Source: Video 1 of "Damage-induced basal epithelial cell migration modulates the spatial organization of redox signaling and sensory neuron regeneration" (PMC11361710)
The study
The authors injure the tailfin of living, anaesthetised zebrafish larvae, 3 days post-fertilization, either by cutting it with a surgical blade (transection) or by burning it with a fine-tip cautery pen. They compare how the skin cells (keratinocytes), reactive oxygen species and sensory axons respond to the two kinds of injury.

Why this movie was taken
It is part of the basic description of keratinocytes after each injury. The larvae are Tg(Krt4:UtrCH-GFP): a pan-keratinocyte promoter drives the actin probe Utrophin fused to GFP, shown in greyscale. Left panel: tailfin transection. Right panel: burn. A few individual cells in each panel were coloured yellow afterwards so they can be followed; yellow is not a fluorescent marker. Spinning disc confocal, 2 frames/min. Each panel has its own clock, apparently min:s, starting at 00:00; in the last frame the left reads 28:59 and the right 59:02, so the panels do not cover the same length of time. Scale bar 20 µm.

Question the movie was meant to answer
What do keratinocytes do after a cut and after a burn, and does the response differ between the two injuries?

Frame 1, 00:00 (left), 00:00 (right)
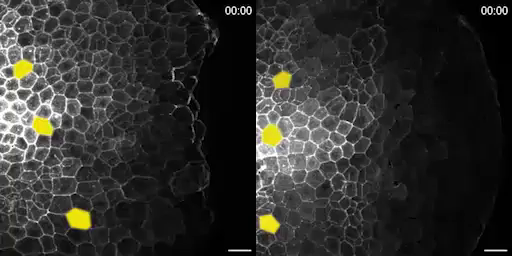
The larval tailfin is covered by a living epidermis only two cells thick, a superficial keratinocyte layer over a basal one that rests on matrix and is threaded by sensory axons. Utrophin-GFP binds F-actin, so the signal outlines each keratinocyte's cortex, where actin is coupled to the junctions that hold the sheet together and let pulling forces pass from cell to cell. The tracked cells will show whether keratinocytes well back from the damage move, how far, and whether neighbours move together. In other work on larval fins, wounding releases osmotic and damage cues that can trigger basal cell migration and actomyosin contraction at the edge.

At the start, both sheets are still close-packed polygons away from the wound, but the injuries differ. The cut has removed the fin tip, so living cells end at a ragged free margin, with stretches of strong F-actin along it that may be early contractile assembly or folded, compacted cells. The burn has left tissue in place: the fin outline persists, but between it and the intact sheet lies a broad zone where cortical actin is faint or missing, with small gaps between cells. Those cells are probably dead or dying, although weak expression or focus could contribute to the dimness.

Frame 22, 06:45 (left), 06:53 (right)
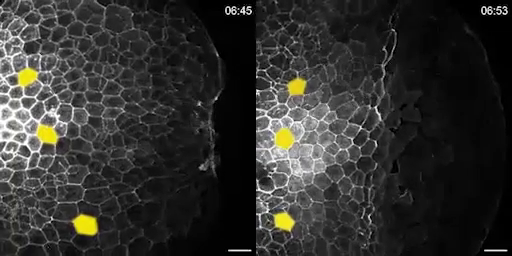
After the cut, keratinocytes make a brief, coordinated shift and then nearly stop, whereas after the burn they slow but keep going. The three tracked cells in the cut fin move 8–11 µm within about 3 minutes, but only 3–6 µm of this is toward the wound; the rest runs along the margin and partly relaxes by 6:45, so the whole fin is probably settling too. Cells about 45 µm from the margin travel farther, 15–28 µm, as its loose actin-rich outline gathers into a tighter strip and clump. This supports compaction and contraction at the edge, possibly with basal cells pulling the superficial layer along, though only superficial outlines can be followed here.

In the burned fin the tracked cells advance 12–14 µm, slowing from 2–3 to about 1 µm/min. In the first three minutes the two fins therefore differ little in speed. The boundary of the intact sheet gains 5–8 µm, so cells between appear to crowd against the dim zone. F-actin strengthens in narrow cells along that boundary, perhaps under compression or tension. The dim zone hardly follows and its gaps persist, consistent with dead tissue.

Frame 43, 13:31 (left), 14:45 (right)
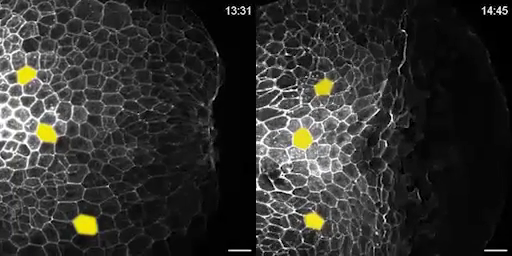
The cut epidermis has settled while the burned one accelerates. After transection, the tracked keratinocytes hold position within about 2 µm. Remodelling is confined to the wound: cells there narrow and converge on one stretch of margin, and the actin-rich clump flattens into it, as expected if local contraction is gathering the edge.

In the burned fin, the tracked cells advance another 16–26 µm. They speed up from roughly 1–2.5 to 3.5–5 µm/min over the last four minutes, and the two flanking cells outrun the central one, so the sheet shears as it moves. Its actin-rich boundary gains only about 5–11 µm. Cells behind stretch along the direction of travel with strong cortical F-actin, suggesting tension, while those ahead crowd and some outlines darken, perhaps by folding out of focus. The sheet therefore seems to be dragged, probably by basal cells beneath, rather than led by its edge. The dim zone now crumples ahead of it, as passive dead tissue would.

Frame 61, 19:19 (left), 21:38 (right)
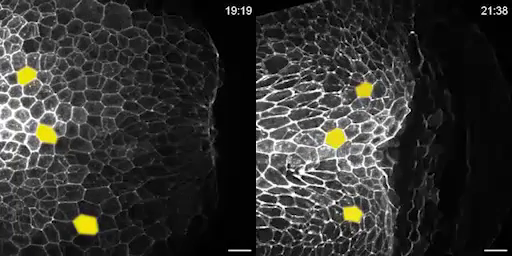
The burned epidermis is now surging, and a dark cleft opens within its crowded front. By about 16 minutes cells ahead of the central tracked cell lose their outlines, and within roughly two minutes the darkness spreads along the front. The narrow, actin-rich cells that marked the sheet's boundary lie beyond the cleft, not behind it, and still advance about 14–21 µm, with some dim cells just ahead of them. The gap is therefore not a clean separation of living from dead tissue: crowded keratinocytes may have folded out of focus, torn or ruptured. Behind it the sheet has a sharp rim with strong F-actin along parts, which could be a free margin or the crest of a fold.

The flanking tracked cells travel about 35 µm at a steady 5 µm/min. The central one covers about 29 µm, lagging before it matches them. All outrun the boundary row, so cells at the front must still crowd or fold. Behind, keratinocytes stretch into long, actin-rich spindles while the flanking tracked cells draw about 8 µm closer together, as in a sheet pulled lengthwise. Basal cells remain the probable driver.

In the cut fin, tracked cells stay put and the gathered edge barely changes, so its early response has not resumed.

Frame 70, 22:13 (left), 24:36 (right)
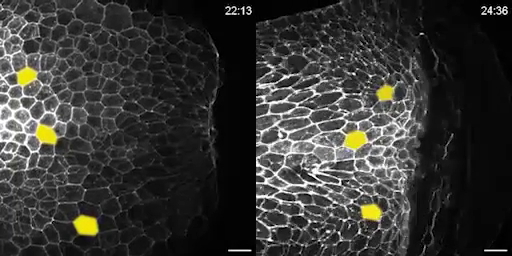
The burned epidermis is now surging as one unit, and the rim behind its cleft has evened out. All three tracked keratinocytes advance about 17–19 µm in three minutes, a near-steady 5–7 µm/min, so the shear between centre and flanks has largely gone. The rim gains most where it had lagged ahead of the central cell, filling the notch, and only about 10–15 µm at the flanks. Cells just behind it pack into narrow, overlapping outlines, and its sharp actin-rich border becomes hazier, perhaps because the edge is folding or tilting out of focus. Stretched spindles persist farther back, so the sheet still looks driven from behind its edge, probably by basal cells.

The actin-rich cells beyond the cleft advance 15–18 µm, almost exactly in step with the sheet. They are probably still joined to it by tissue lying out of focus in the cleft, although shared matrix or moving deeper fin tissue could carry both.

The cut epidermis stays still.

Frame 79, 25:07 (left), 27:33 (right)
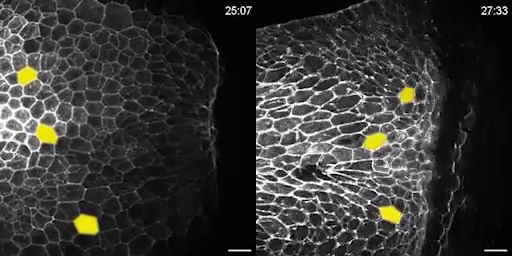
The burned epidermis keeps surging as a sheet, and the rim of its cleft now nearly keeps pace. The three tracked keratinocytes travel about 17–19 µm in three minutes, again near 6 µm/min with no sign of slowing, while the rim gains roughly 12–15 µm. Crowding at the front therefore continues, but more slowly.

Strain is also concentrating within the sheet. Spindle-shaped cells fan forward from an actin-rich pucker, and the dark pocket behind it widens as the pucker is carried along. A small tear, a lost cell or a fold dropping out of focus could each explain this. The central tracked cell becomes longer and tilted, as expected under uneven pull.

The actin-rich row beyond the cleft again shifts by 12–16 µm, while the fin's faint outer border draws slightly inward. Dim tissue between them is probably being squeezed, or the tip is curling. A border moving the opposite way cannot carry keratinocytes outward, so movement of the sheet itself better explains their path than whole-fin drift.

The cut epidermis remains still.

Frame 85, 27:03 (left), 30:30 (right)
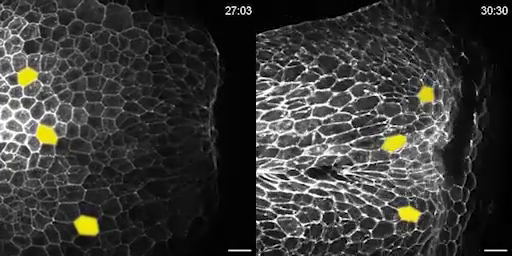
The burned epidermis keeps surging with no clear sign of slowing: the three tracked keratinocytes move together, 16–17 µm in three minutes, still between 5 and 6 µm/min. Strain is now uneven along the front. The rim of the cleft nearly keeps pace on one side of the central cell but gains only about 10 µm beside it, so a notch reappears and cells crowd behind it. The actin-rich pucker also lags, at about 13 µm, leaving its fan of spindles under stretch, and keratinocytes behind the dark pocket converge on a second bright point. That favours a lengthwise fold or constriction in the sheet, though a tear remains possible.

Near one flank, the cleft now fills with polygonal outlines that join the sheet to the actin-rich row travelling ahead of it. That row was the sheet's boundary before the cleft opened, so the polygons are probably crowded cells that dropped out of focus then and are now rising back into view. Here at least, the sheet had folded or dipped rather than broken through.

The cut epidermis stays still.

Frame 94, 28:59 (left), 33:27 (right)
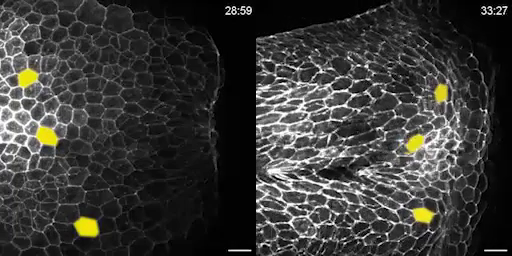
The burned epidermis has closed its cleft, just as movement becomes uneven again. The central tracked keratinocyte covers about 18 µm, quickening to 6–7 µm/min, while the flanking two cover only 12–13 µm and slow towards 4. The flanks may be meeting resistance near the tip while the centre fills its notch. Keratinocytes pack into small, actin-rich cells ahead of the central one, which shortens, and one flanking cell narrows along the direction of travel, both consistent with compression.

The gap closes over three minutes although the actin-rich row beyond it also shifts about 6–10 µm outward. Advance of the tracked cells alone cannot account for this, so folded front cells probably flatten or return to focus. Continuous polygons now run from the tracked cells to the row that bounded the sheet before the cleft opened, which argues that most cells there were hidden rather than lost, though local tears that resealed are possible. Beyond the row only a thin faint fringe remains where the broad dim zone lay, so the dead tissue has probably been compacted, shed or turned out of view.

The cut epidermis ends its recording at 28:59, still settled.

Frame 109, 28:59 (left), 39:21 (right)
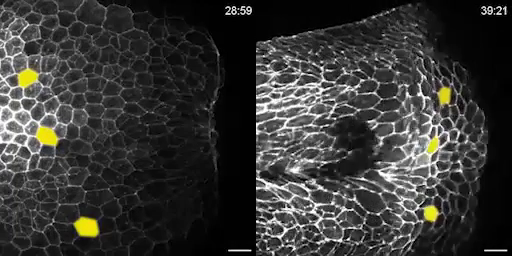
The burned epidermis is braking at the fin tip while the sheet behind keeps arriving. The flanking tracked keratinocytes move only about 4–7 µm in six minutes and almost stop after the first two. The central one covers about 16 µm, but drops from roughly 6 to 2–3 µm/min and narrows along the direction of travel, amid crowded cells with strong cortical F-actin. Well behind them, keratinocytes still flow toward the tip at about 4 µm/min, so the sheet must shorten in between; the drive has not simply faded. Ahead of the flanks, thin stacked outlines open into polygons reaching the now rounded outer border, which fits front cells unfolding. That border does not advance, and draws back at one flank, so packing there probably resists further movement.

Behind the central cell, keratinocyte outlines fade within two minutes, and the dark area grows and joins the earlier pocket, reaching roughly 40 by 50 µm. Faint outlines linger inside, with no obvious recoil or continuous actin rim, so the shortening sheet probably buckled out of focus; tearing or cell loss remains possible.

The cut panel is frozen on its last image.

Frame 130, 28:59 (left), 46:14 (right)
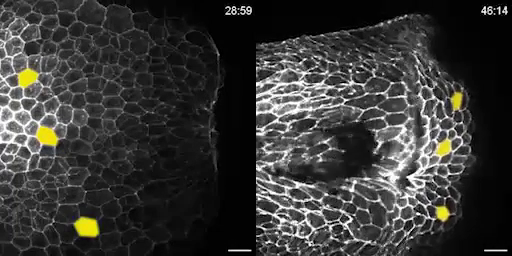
The burned epidermis has changed from surging to slowly reshaping around a shrinking tip, still fed from behind. All three tracked keratinocytes creep outward about 10–12 µm in seven minutes, roughly 1.5 µm/min, so the flanks' near-stop was only a pause. Cells at the rear of the sheet move about 3.5 µm/min, so it continues to shorten between them. The outer border draws inward by about 5–15 µm and its outermost cells fade, as expected if the tip is rounding or curling and carrying cells over its edge; contraction or shedding could contribute.

A dark, curved furrow deepens across the sheet behind the central cell and ends at the actin-rich pucker. The furrow and the front rim of the dark pocket barely move, while distinct polygons open between furrow and tracked cell, which broadens. Compression ahead of the furrow is therefore easing, probably as overlapped cells unroll from a fold, although a partial split is possible.

The dark pocket extends backward, now dimming a region roughly 70 µm long. Outlines persist within much of it, favouring sinking or buckling over wholesale cell loss.

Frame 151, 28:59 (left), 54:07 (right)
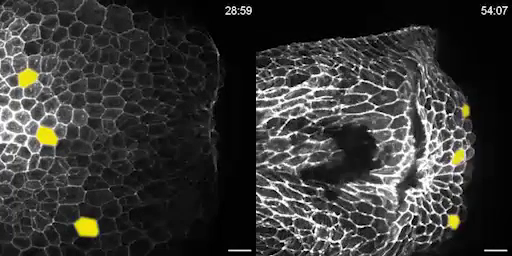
The burned epidermis keeps flowing slowly over its tip while more sheet is fed in behind. The tracked keratinocytes move about 11–15 µm in eight minutes, under 2 µm/min, partly sideways in step with the fin's flank, so tissue shift contributes. The outer border stays nearly fixed, and one flanking cell shrinks sharply as it reaches it, as expected if cells are rolling over a curved rim, though apical constriction is possible.

The furrow lengthens into a dark cleft about 100 µm long and up to 10 µm wide, running through the pucker toward the opposite flank. Its rear lip, bordered by strong F-actin, advances only about 5 µm while cells ahead travel 10–15 µm. The cleft does not widen to match; instead extra polygons appear ahead of it and others stretch out from the pucker. A deep fold paying out hidden cells fits this better than a split, though a partial split remains possible.

Behind the pocket, keratinocytes travel about 30 µm toward it, roughly 3.5 µm/min, and the outlines of those reaching its edge fade, yet its front rim stays fixed and its dark core enlarges slightly. That suggests a stationary trough swallowing the sheet, with a tongue of still visible cells between its arms.

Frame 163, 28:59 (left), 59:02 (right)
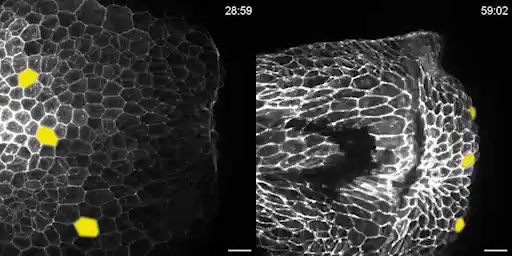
The burned epidermis is still creeping over its rounded tip an hour after injury, without settling as the cut one did. The tracked keratinocytes move another 6–9 µm in five minutes, 1–2 µm/min, while cells at the rear of the sheet still advance about 3.5 µm/min, so the tip alone has slowed. The fin's corner shifts a few micrometres the same way, so part of this is whole-tissue movement. One flanking cell narrows further at the rim, as expected if it is turning over the edge.

The cleft narrows slightly, and faint signal fills its upper part while the lower part stays dark. That again fits a deep fold, though closure of a partial split is possible. The pocket's dark arms lengthen around a tongue of visible cells and its front rim stays in place, as in a fixed trough in a buckled sheet.

Summed over the movie, the burned keratinocytes travel well over 150 µm, against about 8–10 µm after the cut, a brief response versus sustained sheet movement. Basal drive remains inferred.

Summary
The larval epidermis is a thin, junction-linked sheet, so forces made in one place move or deform cells far away. Utrophin-GFP shows this as changing F-actin outlines of superficial keratinocytes. After transection, tracked cells far from the wound shifted 8–11 µm within about 3 minutes, only 3–6 µm of it wound-ward. Cells about 45 µm from the margin moved 15–28 µm and converged as it tightened, then the sheet stayed settled to 28:59.

After the burn, the sheet started at 2–3 µm/min, slowed to about 1 by 6:53, accelerated from about 11 minutes and surged at 5–6 µm/min from about 20 to 32 minutes. Keratinocytes behind stretched into actin-rich spindles while those ahead crowded, and by 16:43 a dark cleft opened within the crowded front. The sheet's former boundary cells travelled ahead of it in step, and by 33:27 polygons filled the gap, so it was probably mostly a fold. Cells at the tip braked by 39:21 and then crept at 1–2 µm/min, but the sheet behind kept arriving at about 3.5 µm/min, feeding a fixed dark pocket and furrow. Basal migration probably drove this, but basal cells were not visible. The fin outline moved only about 15 µm at most while it could be followed through the early surge, so whole-fin shift explains little of the path.

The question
After a cut, keratinocytes make a brief movement, largest near the margin, where lasting shape change is concentrated. After a burn, they move collectively for an hour, about 170 µm net, with stretching, crowding and buckling. The responses clearly differ, though not in speed during the first three minutes, and unequal recording lengths do not explain it: at 19:19 the cut cells had moved about 8 µm, while at 21:38 the burned ones had moved 56–73 µm. The 00:00, 19:19/21:38 and 27:03/30:30 frames show this best. The movie answers the descriptive question clearly for these two fins, but not reproducibility, cause, healing, or how the cut epidermis behaves after 29 minutes.

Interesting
1. Burned keratinocytes slow first and accelerate only from about 11 minutes. A slow signal, recruitment of more basal cells, or release from a damaged tether could explain this. In another burned larva of the study, labelled basal cells follow a similar course, about 125–165 µm in an hour, but shift only 6–8 µm in isotonic medium. Tracking both layers together, and inhibiting Arp2/3 or myosin at different times, would test the cause.

2. Spindles lie behind a crowded front, so the superficial margin probably does not lead. I am fairly confident of the strain pattern, less so of basal drive. Laser cuts behind and ahead of the front would compare tension, while two-colour imaging would show whether basal cells move first. Tracking notochord or fin mesenchyme would measure any whole-fin movement.

3. The dark pocket and furrow are probably folds. Cells flow toward the pocket while its front rim stays fixed, and extra cells appear ahead of the furrow without matching widening. Partial splits are not excluded. Deep z-stacks with a membrane label and a death dye would distinguish them, and show what becomes of the dim distal cells.

